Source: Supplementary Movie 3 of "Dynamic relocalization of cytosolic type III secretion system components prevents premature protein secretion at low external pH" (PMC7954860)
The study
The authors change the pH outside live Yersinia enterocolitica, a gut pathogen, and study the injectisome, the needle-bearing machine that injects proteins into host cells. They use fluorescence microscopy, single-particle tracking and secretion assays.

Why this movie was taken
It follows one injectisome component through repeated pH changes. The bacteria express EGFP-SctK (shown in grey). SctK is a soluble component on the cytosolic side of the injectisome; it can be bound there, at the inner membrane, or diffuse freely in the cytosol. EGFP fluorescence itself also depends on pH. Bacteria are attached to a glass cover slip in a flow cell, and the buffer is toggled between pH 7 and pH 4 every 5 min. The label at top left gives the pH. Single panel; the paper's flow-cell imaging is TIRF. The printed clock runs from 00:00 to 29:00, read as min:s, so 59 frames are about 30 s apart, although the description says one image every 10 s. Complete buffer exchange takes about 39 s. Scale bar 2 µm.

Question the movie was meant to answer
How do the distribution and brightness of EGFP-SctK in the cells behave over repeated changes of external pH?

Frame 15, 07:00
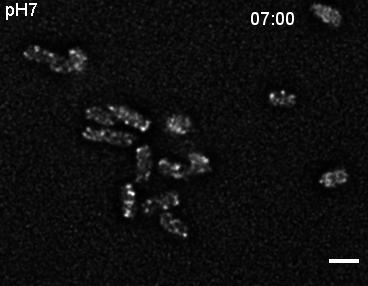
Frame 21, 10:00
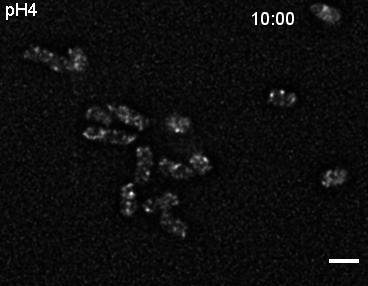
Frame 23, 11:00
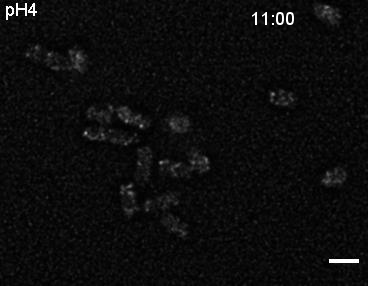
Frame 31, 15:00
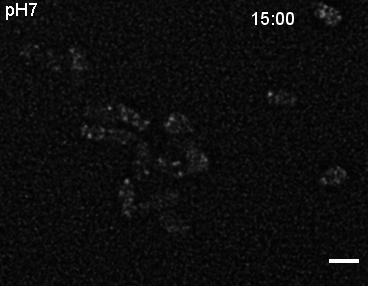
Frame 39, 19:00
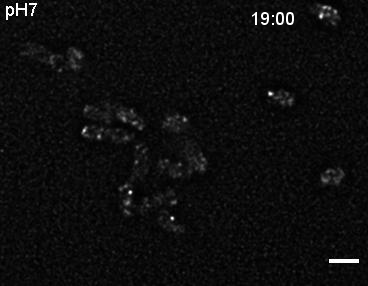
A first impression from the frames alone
SctK docking does not follow EGFP brightness: release lags dimming, and re-docking comes before brightness recovers. Seen: cells are dim with foci at 10:30-11:00, dim without foci at 13:00, and dim with foci again at 15:00. Most of the brightness recovery comes only afterwards, by 16:30. Similarly low signal therefore goes with both docked and undocked states. Established: EGFP dims in acid, so a reversible brightness change partly reports cytosolic pH. Inference: cytosolic pH alone does not set docking. A periplasmic or membrane-spanning sensor that resets faster than the cytosol fits better, and this weakens the earlier idea that cytosolic acidification contributes strongly to release. Brightness also includes bleaching and focus, so the argument is qualitative.

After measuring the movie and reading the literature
Docking and brightness are partly out of step
In 14 bacterial cells or cell pairs followed through three acid rounds, an injectisome part could be docked or free at the same brightness, but the order of letting go and dimming reversed between rounds, so the movie adds little to the paper's own evidence that acid is sensed outside the cell interior.

SctK sits on the cytosolic face of the injectisome, and its EGFP tag dims in acid. The first reader saw cells of similar dimness with SctK docked or free, and argued that cytosolic pH alone does not set docking.

Against first. The order is not stable. In the first acid step foci vanish before most of the dimming in 12 of 14 cells or cell pairs (frames 2-3). Early re-docking is significant only in the cited rise, and there all 14 units dip in brightness at frame 30, before foci appear, so part of the 'late recovery' refills a dip I cannot explain. The intervals for the other two rises include zero. The SctQ movies do not reproduce the order: in Movie 4, five of seven cells or clusters lose contrast with little dimming, and in Movie 5 one of twelve is clear, with clipping in both. No cytosolic or periplasmic pH readout exists in these movies, so the sensor's location is untested here.

What holds. Docking is not one function of brightness. Focus contrast falls from frame 23 to 29 at equal mean brightness in 11 of 14 units, and rises from frame 30 to 31 at unchanged mean brightness in 13 of 14 (images). At frame 31, ten of 14 are both dimmer than their acid floor and more docked. Release lags dimming by about 0.9 and 1.0 min in the second and third acid steps, though in only 9 and 10 of 14 units; a second focus index agrees. Noise does not explain this, since equally dim frames give low contrast too.

What it means. Late release and early re-docking are also what a low cytosolic threshold with a slow off-rate would give, and most points fit. Brightness is an impure clock as well: neutral plateaus fall from 28 to 15 to 10, and the pool redistributes.

The paper answers the larger question better. Cytosolic pH stays at 6.3-6.4 in external pH 4, and SctQ foci persist when an ionophore sets the cytosol near 6.3 or 6.0. SctD overexpression protects docking, SctD becomes mobile in acid, and release is seen with mCherry and Halo tags on SctL. I found no plot of brightness against docking through a transition.

The reader's conclusion is therefore already published on stronger evidence; the timing is the only addition, and it is inconsistent. Imaging a pH-insensitive SctK fusion with a ratiometric cytosolic sensor every few seconds would test it.

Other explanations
1. Cytosolic pH with a low threshold plus a slow off-rate (about 15%). It predicts late release and early re-docking without any other sensor. For: R is near full at plateau-normalised B of 0.26-0.33 (frames 22, 42, 52) and half at 0.08 (frame 23). Against: frame 31 in 10/14 units; acid 1, where R is gone at B=0.48; DNP foci at pH 6.0 (SctQ).
2. Brightness is a poor pH clock: bleaching, thin-layer illumination, deconvolution, redistribution (about 65% that it contributes materially; compatible with the best account). For: neutral plateaus fall 28.4, 14.9, 10.4; interior level drops 11.7 to 8.4 while foci form at flat mean; the paper reports cytosolic SctK signal rising about 1.5-fold at pH 4 (Fig. 2c), whereas interior level falls here. Could explain the reversal in acid 1.
3. Focus or flow disturbance explains the frame-30 dip (about 30%). For: 14/14 units dip at the switch. Against: only 1/14 dips at the same label change in cycle 1 (frame 9 to 10); cell areas and halo barely change.
4. Noise inflating R (under 5%): equally dim frames give low R; Q agrees.

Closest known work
PMC7954860 (source, opened) is nearest: it already concludes, by direct tests, that cytosolic acidification does not cause release and places detection in the periplasm through SctD. Left as new: only the within-movie timing of SctK docking against brightness, which is inconsistent between cycles. PMC12603124 (opened at passages): cites that low-pH SctD release and studies SctD exchange; no brightness timing. PMC2851621 (opened at passages): GFP fluorimetry reports E. coli cytosolic pH on a seconds scale; no injectisome. Abstracts only: PMC5686162 (E. coli intracellular pH threshold near 6.5), PMC5490264, PMC10769875, PMC9769973, PMC4295842 (cytosolic component dynamics).

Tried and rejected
'Release always lags dimming': rejected by acid 1 (12/14 opposite) and not supported in SctQ Movie 4 (5/7 lose contrast with little dimming). 'Re-docking always precedes brightening': neutral 1 and 3 intervals include zero. Per-unit order as proof: too scattered (8-12 of 14). Noise: rejected by equally dim frames and by a second index. Simple defocus at frames 29-31: not seen in area or halo, not fully excluded. Movie 5 as replication: R falls in most cells as brightness rises, in clipped overlays; only 1/12 is clear.

